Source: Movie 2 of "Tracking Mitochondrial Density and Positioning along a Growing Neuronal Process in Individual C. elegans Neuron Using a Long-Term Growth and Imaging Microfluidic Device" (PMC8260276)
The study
The authors follow mitochondria in touch receptor neurons of living C. elegans, over short times and through development, in worms immobilized by a microfluidic device or an anesthetic.

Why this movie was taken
It belongs to the bleaching experiments on stationary mitochondria in the PLM neuronal process, apparently in an L4 animal. Strain jsIs609 expresses GFP targeted to the mitochondrial matrix (shown in white); some GFP also faintly fills the process. After a pre-bleach period, one stationary mitochondrion, marked by the arrow, is bleached with a 405 nm laser. Imaging is by spinning disk, 60x objective, at 3 or 4 frames per second. Single panel; no clock or scale bar is visible. Not stated for this clip: levamisole or device immobilization (the Methods describe levamisole for bleaching), region of the process, direction of the cell body, and playback speed.

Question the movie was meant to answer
What happens at the site of a stationary mitochondrion after it is bleached, and how do other mitochondria behave there?

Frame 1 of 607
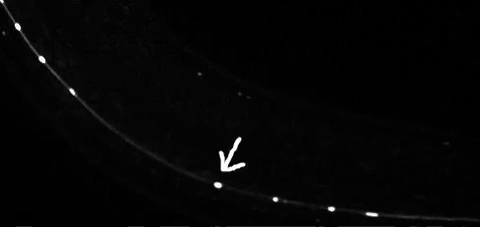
The PLM touch receptor neuron runs a single long, thin process along the worm's body, too long for its distant parts to rely on the cell body alone for ATP and calcium buffering. It therefore spaces mitochondria along its length. In C. elegans touch neurons, kinesin and dynein set how many mitochondria the process holds (PMC5997755), but most are parked at any moment, probably held by docking to the cytoskeleton.

Here the matrix-targeted GFP picks out seven compact mitochondria along the process, with an eighth cut off at the edge of the view. Most are short ovals, and the one farthest beyond the arrowed mitochondrion is more elongated. A much smaller, fainter point sits about two body lengths beyond the first parked mitochondrion on that side, away from the arrow; it could be a small mitochondrion. The spacing is uneven: a long stretch on one side of the arrowed mitochondrion holds no bright organelle, while three others sit at closer intervals on its other side. Faint GFP in the shaft shows the process is continuous across that empty stretch.

The arrowed mitochondrion is still bright, so this is the pre-bleach state. A single frame cannot show which mitochondria are stationary. Bleaching will destroy its GFP signal without necessarily removing the organelle, so any light returning there could come from a mitochondrion arriving, pausing or fusing, or from newly imported GFP. Bright mitochondria passing through would show that the site remains open to traffic.

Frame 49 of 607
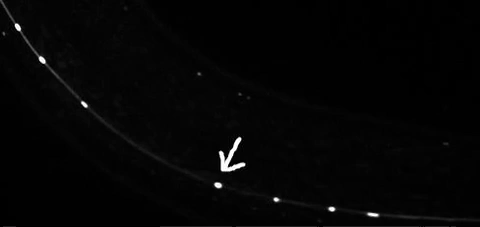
A motor is now hauling one mitochondrion along the process while its neighbours stay parked. The mitochondrion bordering the empty stretch moves into it, toward the arrowed site, covering roughly two of its own lengths. It travels steadily over the first third of the interval, then creeps on in the same direction. This stop-and-go run fits microtubule transport, with the slowdown probably reflecting motors detaching, opposing motors pulling, or a brief docking. Kinesin or dynein could be responsible, since the direction of the cell body is unknown.

The small faint point beyond the arrowed mitochondrion is mobile too, so it is probably a small mitochondrion rather than a fixed swelling. It backs off slightly, turns, and closes on the first parked mitochondrion until the two can no longer be told apart near the end of the interval. Touching is not fusion, and the parked organelle is too bright to show any mixing.

The two mitochondria behind the larger mover and the four from the arrow onward keep their places, so these movements are not the worm shifting or the process stretching. The arrowed mitochondrion is still bright and stationary, supporting its choice as a bleaching target. The mitochondrion cut off at the edge leaves the view early and stays out after the parked ones return to their first positions, so it has probably moved away from the arrow.

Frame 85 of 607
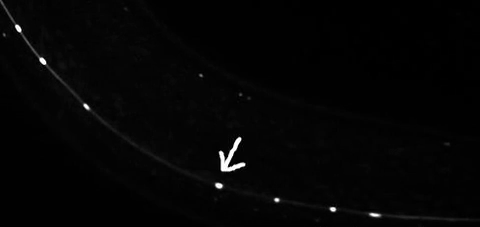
The mobile mitochondrion has almost stalled. It creeps only about a quarter of its own length farther toward the arrowed site, after allowing for a slight drift shared by the other mitochondria and by spots outside the neuron. The sustained run has therefore not resumed, but nor is the organelle clearly locked in place. Such slow residual movement could come from a few weakly engaged motors, opposing kinesin and dynein, or a loose tether to the cytoskeleton; the movie cannot separate these.

The small mitochondrion stays against the first parked mitochondrion beyond the arrow, hidden in its brightness on neither side as a separate point. It could be docked there, tethered, fused, or slowly squeezing past in the thin process.

The other mitochondria hold their spacing within the limits of the drift, as expected for docked organelles. The arrowed one remains compact and bright, so bleaching has not yet happened, and no mitochondrion has reached or passed it. The mitochondrion earlier cut off at the edge has not come back.

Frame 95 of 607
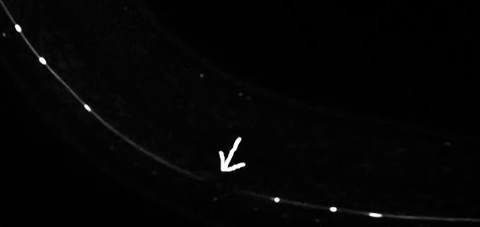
The 405 nm laser has now bleached the arrowed mitochondrion. It is bright and in place until shortly before this frame, then almost all its matrix GFP signal is gone, without dimming gradually or moving away. Bleaching destroys the fluorophore, so the organelle is probably still docked there but nearly invisible; whether its membrane potential or ATP production survived cannot be read from this signal.

The faint GFP in the shaft is also lost for a short stretch on either side, leaving a dark gap. Small soluble proteins usually diffuse across a few micrometres within seconds, so refilling of this gap would show that the process is still continuous, whereas a lasting gap or retracting ends would suggest damage.

The first parked mitochondrion beyond the arrow grows a bulge on its arrow-facing side. The small mitochondrion reached it from the opposite side, so it is probably now emerging past it; a fragment budding from the parked organelle could look the same. This begins before the bleach, so the laser did not set it off.

The other mitochondria keep their brightness, as expected for separate matrix compartments outside the laser spot. The larger mover shifts only about a quarter of its length, part of which may be a focus change, then pauses. No bright mitochondrion has yet entered the bleached site.

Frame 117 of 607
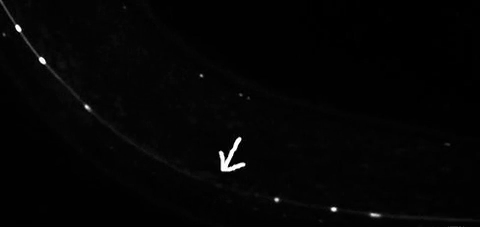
A small mitochondrion leaves the first parked mitochondrion beyond the arrow and runs toward the bleached site. It separates as a faint point on the arrow-facing side, waits about ten frames, then covers the distance to about a third of the way. It had come up to that parked organelle from the far side, so it has probably passed it; fusion followed by fission cannot be excluded after so long an overlap.

Soluble GFP in the shaft is probably diffusing into the bleached stretch. The sharp edges of the dark gap soften at once, with the shaft beside it dimming while distant shaft barely changes, and a very faint thread later spans part of the gap. This argues against the process having been cut. The dimming that follows affects the whole shaft far from the laser, so it is a focus change and not loss by diffusion.

The bleached mitochondrion keeps only a weak spot, clearer about ten frames after the bleach. This could be GFP that escaped bleaching or came back from a reversible dark state, which GFP is known to enter (PMC4169462). Its matrix is enclosed by membranes, so GFP in the shaft cannot simply diffuse in, and no bright mitochondrion has arrived to fuse or replace it.

The larger mover stays paused and dims with the shaft, again from focus. The other mitochondria hold their positions.

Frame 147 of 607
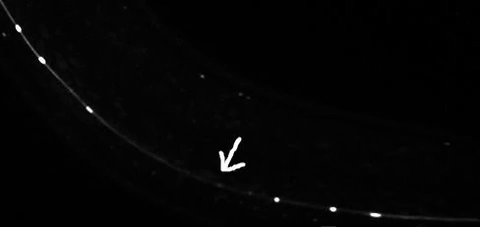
The larger mobile mitochondrion starts creeping toward the bleached site again. It barely shifts for the first two thirds of the interval, then advances in the last third, for a total of about half its own length. The two mitochondria behind it hold still, so this is more than drift. Such a short, slow advance suggests motors re-engaging against a load or loose tether, rather than a full run.

The small mitochondrion slows and stops roughly midway between the parked neighbour it left and the bleached site. A run ending in empty shaft shows that this organelle can pause without meeting another one.

The larger mover brightens together with the shaft and the mitochondria beyond the arrow, which supports the focus explanation for its earlier dimming. A faint, nearly continuous thread now crosses the bleached stretch, still dimmest near the arrow. Better focus contributes, but the thread fits soluble GFP refilling an intact process. The weak spot at the arrow persists and fits residual GFP in the bleached mitochondrion. No bright mitochondrion has arrived, so replacement or fusion has not restored the signal.

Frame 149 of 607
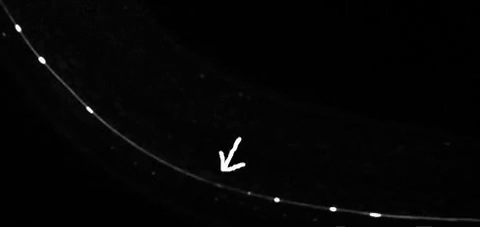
The process is intact across the bleached stretch: sharper focus now shows its soluble GFP as a continuous thread past the arrow. The thread is dimmest around that site, but the shaft there was also the dimmest before the bleach, so relative to its flanks the gap is close to refilled. The shaft brightens along much of its length within a single frame, too fast and too widespread for diffusion, while the spots outside the neuron fade on one side and sharpen on the other. The brightening is therefore a change in focal plane, not a burst of refilling. It does mean that poor focus made the gap look emptier in the last notes than it really was.

The bleached mitochondrion has not regained its matrix signal; only a weak spot remains at the arrow. The small mitochondrion shows as a second, sharper point between it and the next bright mitochondrion, still paused. The larger mover and the others hold their positions, and none has reached the site.

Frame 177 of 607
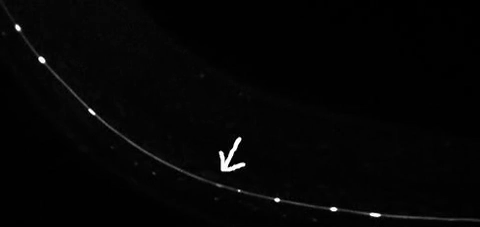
The small mitochondrion is again being carried toward the bleached site. It hardly moves at first, then runs toward the arrow in the second half of the interval, closing about a third of the distance. It has not reached the arrow. Resuming in the same direction after a pause in bare shaft suggests the same motors stay in charge of it.

From the other side, the larger mobile mitochondrion creeps toward the site by roughly a third to half its length, while those behind it stay put. The two therefore move in opposite directions. If this is the anterior PLM axon, where most growing microtubules point plus-end away from the cell body (PMC10470942), both kinesin and dynein are active here; in the posterior process, where orientation is mixed, one motor could serve both directions.

Soluble GFP keeps refilling the bleached stretch, which roughly doubles in brightness while the flanking shaft gains less. The weak spot at the arrow brightens with the shaft and focus but does not regain its matrix signal, consistent with a bleached mitochondrion still docked.

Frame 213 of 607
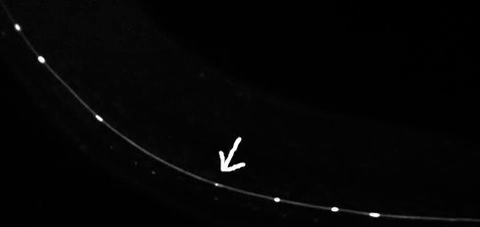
The small mitochondrion has now been carried to the bleached site, so the bright point of light there is an arrival and not recovery of the bleached matrix. It runs the whole remaining distance without reversing, faster at first and slower over the last stretch. On the way it comes up beside the faint residual spot of the bleached mitochondrion, and only then do the two become one body, with the bright point now at or just past that spot's earlier position.

Overlap is not fusion. Fusion would let matrix GFP spread through the larger bleached organelle, yet the bright point itself stays as small as before. The slowing probably reflects crowding, a brief docking or weaker motor engagement. Whether it stops or passes will show if a bleached mitochondrion can be passed like the intact neighbour it probably got by earlier.

From the other side, the larger mobile mitochondrion creeps about one body length toward the site while those behind it stay parked, so opposite-direction transport continues in the same process.

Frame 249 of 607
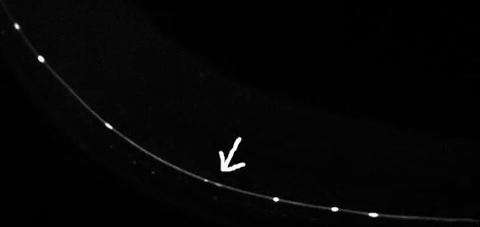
The small mitochondrion passes the bleached one and continues in the same direction, so this site lets an organelle through. It creeps at first, then moves faster as it clears the site, leaving a faint spot where the bleached mitochondrion was. Two separate points, one staying and one leaving, argue that the bleached organelle is still docked and that the earlier overlap was not lasting fusion. The one left behind has not visibly gained matrix GFP; a brief contact exchanging too little to detect cannot be excluded. The slow passage fits local crowding or a short-lived tether, but ordinary motor pausing could do the same.

From the other side, the larger mobile mitochondrion also speeds up in the second half, covering about one and a half body lengths toward the site. The two movers are now approaching each other across the formerly empty stretch, while the remaining mitochondria stay parked apart from slight shared drift. Opposing transport therefore continues after the bleach, which has not visibly impaired it.

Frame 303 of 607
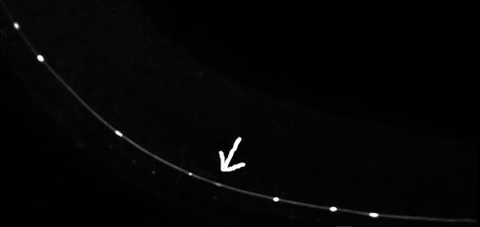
The two moving mitochondria continue toward each other, closing about a quarter of the distance between them across the formerly empty stretch. Both advance, stop almost completely in the middle of the interval, then resume, fastest at the end. Because they travel in opposite directions, shared drift cannot explain their matching pauses. With only two organelles, coincidence is the simplest reading. A brief calcium rise can halt mitochondria through Miro in cultured neurons (PMC4211407), but a halt of everything in the process is unlikely here, because the middle one of the three mitochondria on the other side moves during the pause.

That middle mitochondrion creeps toward the arrow by about a quarter of its length relative to both its neighbours, giving back much of a similar creep the other way over the preceding frames. Its return suggests a docked organelle with some play in its tether.

The small mitochondrion more than doubles its distance from the bleached one, confirming that it passed. It remains a compact point, while the faint spot left at the arrow neither follows nor regains matrix GFP. This further weakens fusion and supports a bleached mitochondrion that stays docked.

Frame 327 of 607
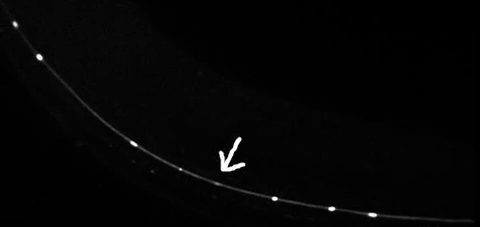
The two moving mitochondria now run under separate control, closing more than a third of the distance between them. The larger one hardly moves at first, speeds up sharply and then slows somewhat, covering about two and a half of its own lengths toward the bleached site. The small one starts moving earlier and nearly stalls while the larger is still advancing, then picks up again. This offset makes the shared pause I noted earlier more likely coincidence than a calcium signal halting both, although it cannot rule out a brief signal at that time. Each organelle's speed probably depends on its own engaged motors and local attachments.

The small mitochondrion is now about a third farther from the bleached one, whose faint spot keeps its place relative to the parked neighbours and regains no matrix GFP. The middle mitochondrion beyond the arrow has stopped creeping and keeps its spacing. The movers have not met, so whether they pass, dock or fuse is still open.

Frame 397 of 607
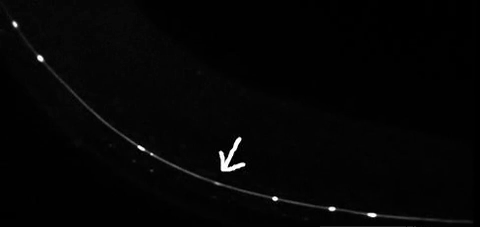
The two mitochondria moving in opposite directions are now almost in contact, having closed nearly four fifths of the gap between them, and a short stretch of shaft still separates them. The small one does most of the travelling. It runs quickly through the first half, slows, nearly stalls, then moves on without reversing. The larger one creeps at first, then jumps most of a body length just as the small one stalls, and stops again. These out-of-step bursts further support separate motor control over a signal halting both. The small organelle's longer runs may reflect fewer tethers or less drag, but a difference in active motors would do as well.

Neither mover has visibly exchanged matrix GFP with the other, so passing, docking and fusion all remain possible. The bleached mitochondrion's faint spot keeps its place and regains no signal, although soluble GFP fills the shaft around it. The other mitochondria remain parked apart from slight drift.

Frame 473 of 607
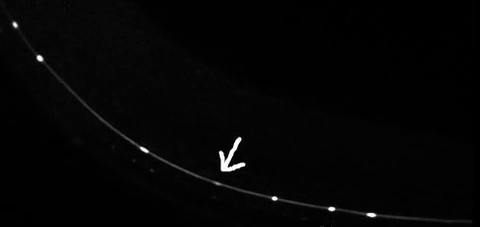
The two mitochondria now meet and move as one body. The larger one does most of the final closing while the small one almost stalls, and their separate points merge into one elongated organelle. This body reverses by roughly two thirds of its length, in the direction the small one had been travelling, then turns and recovers most of that distance toward the bleached site. Midway it is as short as the larger one alone, so the small one then lies fully alongside it. The parked neighbours shift far less.

No small point has reappeared on either side, so what this contact is remains open. Fusion would join their matrices and leave both sets of motors on one organelle, so the back-and-forth could be a tug-of-war between kinesin and dynein. A tight tether would look much the same, since the larger one's signal is too bright to show mixing. Slow passing also remains possible: the small one was hidden for a similar time against the first parked mitochondrion before a point emerged on its other side.

The bleached mitochondrion's faint spot stays put without recovering, so any fusion here has not involved it.

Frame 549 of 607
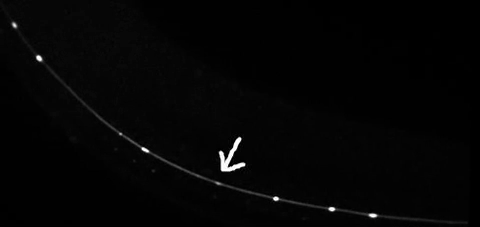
The small mitochondrion gets past the larger one, and their opposite transport resumes. Still joined, the pair first slides back by nearly one body length in the small one's direction, becoming longer and tapered. It stalls and turns, then a faint point emerges on the far side from where the small one had approached. The two draw apart to about three body lengths, the small one accelerating away while the larger recovers its lost ground toward the bleached site and slows.

The shared backward slide suggests a temporary tether or contact that let one organelle's motors drag the other until it gave way. The contact lasted about 100 frames, against roughly 40 at the bleached mitochondrion. A brief "kiss-and-run" fusion, known in other cells (PMC3359327), or full fusion followed by fission could look similar. The point first emerges about as bright as it went in, which weakly favours contact alone, but the larger one's signal is too bright to test exchange properly.

The bleached mitochondrion's spot stays put without recovering, and the other mitochondria remain parked.

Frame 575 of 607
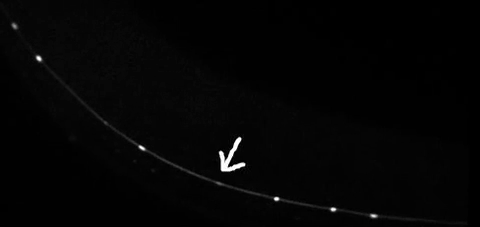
The larger mobile mitochondrion now backs away from the bleached site by about three quarters of its own length, rebounds by about half of that, then nearly stalls with a net retreat of about half its length. The small one keeps running in the direction of that retreat, slowing overall, and the gap between them widens by about half. The parked mitochondria shift only slightly, so the reversal is not drift.

The larger organelle reverses and rebounds while clearly separated from the small one. It therefore probably carries opposing motors of its own, or recoils on an elastic attachment. This weakens my earlier idea that the small one's motors had to drag it backward during contact, although a connection too thin to see cannot be excluded.

The small mitochondrion fades, but so do the shaft and the outermost parked mitochondrion, which fits a focus change better than loss of its matrix GFP. The bleached mitochondrion's spot also weakens without moving, so it shows no recovery and probably remains docked.

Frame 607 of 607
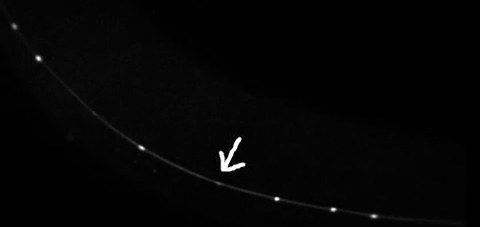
The small mitochondrion keeps travelling away from the bleached site, while the larger one stays paused after its reversal. The small one speeds up, nearly stalls past mid-interval, then moves on without reversing, widening the gap between them by about a third. The larger holds still throughout, so whatever linked them during contact no longer couples their movement. The small one is still short of the next parked mitochondrion, so how it fares there is not shown.

The bleached mitochondrion ends the movie as a weak, fixed spot. Soluble GFP refilled the shaft around it, but its matrix signal never returned, so no fusion or import large enough to detect restored it. It is probably still docked, though its function cannot be read. The small mitochondrion probably passed an intact parked neighbour, then passed the bleached one and later the larger mover, whereas the larger never reached the arrow. Docking here thus coexists with traffic: a stationary mitochondrion, bleached or not, need not block or capture a passing one, though this rests on one traveller.

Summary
The PLM neuron supplies its long process with parked mitochondria while motors move others along it. Times are frame numbers; 607 frames would last about 150–200 s if every acquired frame is shown.

Before the bleach, one mitochondrion leaves its parked neighbours and moves toward the arrowed one (by frame 49). On the other side, a small, faint mitochondrion comes up to the first parked mitochondrion (about frame 45), and a point emerges on the arrow-facing side from about 87 to 97, probably the same organelle having passed. The arrowed mitochondrion loses its matrix GFP just before frame 95, along with soluble GFP in the nearby shaft. Shaft signal spans the gap again by frames 147–149, partly revealed by better focus, so the process is intact.

The small mitochondrion runs toward the bleached one, pauses in bare shaft, overlaps it (about 197–235) and passes it (by 249). It merges with the larger mover at about 417. The pair slides back together, then separates from about 517. The small one continues away, while the larger reverses slightly, rebounds and pauses (549–607).

Kinesin and dynein probably drive these opposite runs. The bleached mitochondrion remains a weak, fixed spot. The other mitochondria stay parked, except that one beyond the arrow creeps about half its length and largely returns.

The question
The movie answers this partly. Matrix GFP does not return to its former level at the bleached site from frame 95 to 607; a weak spot shows soon after the bleach and does not jump when the small mitochondrion passes. The brighter point at frame 213 is that organelle in transit. The bleached mitochondrion is therefore probably still docked, and it neither stopped nor lastingly captured the passing one. No lasting replacement or detectable fusion occurred. Other movies of this study show that a gain can be seen: in Movie 1 the bleached site stays brighter after a mover has gone through, and in Movie 3 a mover arrives and stays.

The intact parked neighbour appears to be passed in much the same way before and around the bleach, so the passage is not a special effect of bleaching.

This rests on one traveller. The larger mover never reached the site. Brief exchange of matrix GFP, slow import beyond the movie, and the bleached organelle's health cannot be judged.

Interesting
1. Two movers stay together for about 100 frames after meeting, slide back by nearly one body length, and separate (frames 417–549). This could be a temporary tether or kiss-and-run fusion. The shared movement is clear, but the mechanism is uncertain; the larger one also reverses alone later. Photoactivating matrix GFP in one mover would test for exchange, and fusion mutants (*fzo-1*, *eat-3*) would test whether the contact needs fusion.

2. The larger mover covers about half its original distance to the arrowed site and ends well inside the formerly empty stretch, making spacing there more even. It started before the bleach, so the bleach did not trigger it. In growing PLM axons, new mitochondria are reported to be added between stationary pairs more than about 24 µm apart (PMC8422848), but there is no scale bar here, and spacing control is only a guess; chance is equally possible. Tracking many movers against gap size would test it.

3. The small mitochondrion lingers at every mitochondrion it meets: about 50 frames at the intact parked one, 40 at the bleached one and 100 at the larger mover. Crowding in the thin process is known to impede cargo in axons (PMC6823667), and brief tethering would also fit. It also paused for about 35 frames in bare shaft, so ordinary pausing remains possible; confidence is low. Comparing speeds and pauses near docked mitochondria, bleached and unbleached, with those in empty shaft would test this.

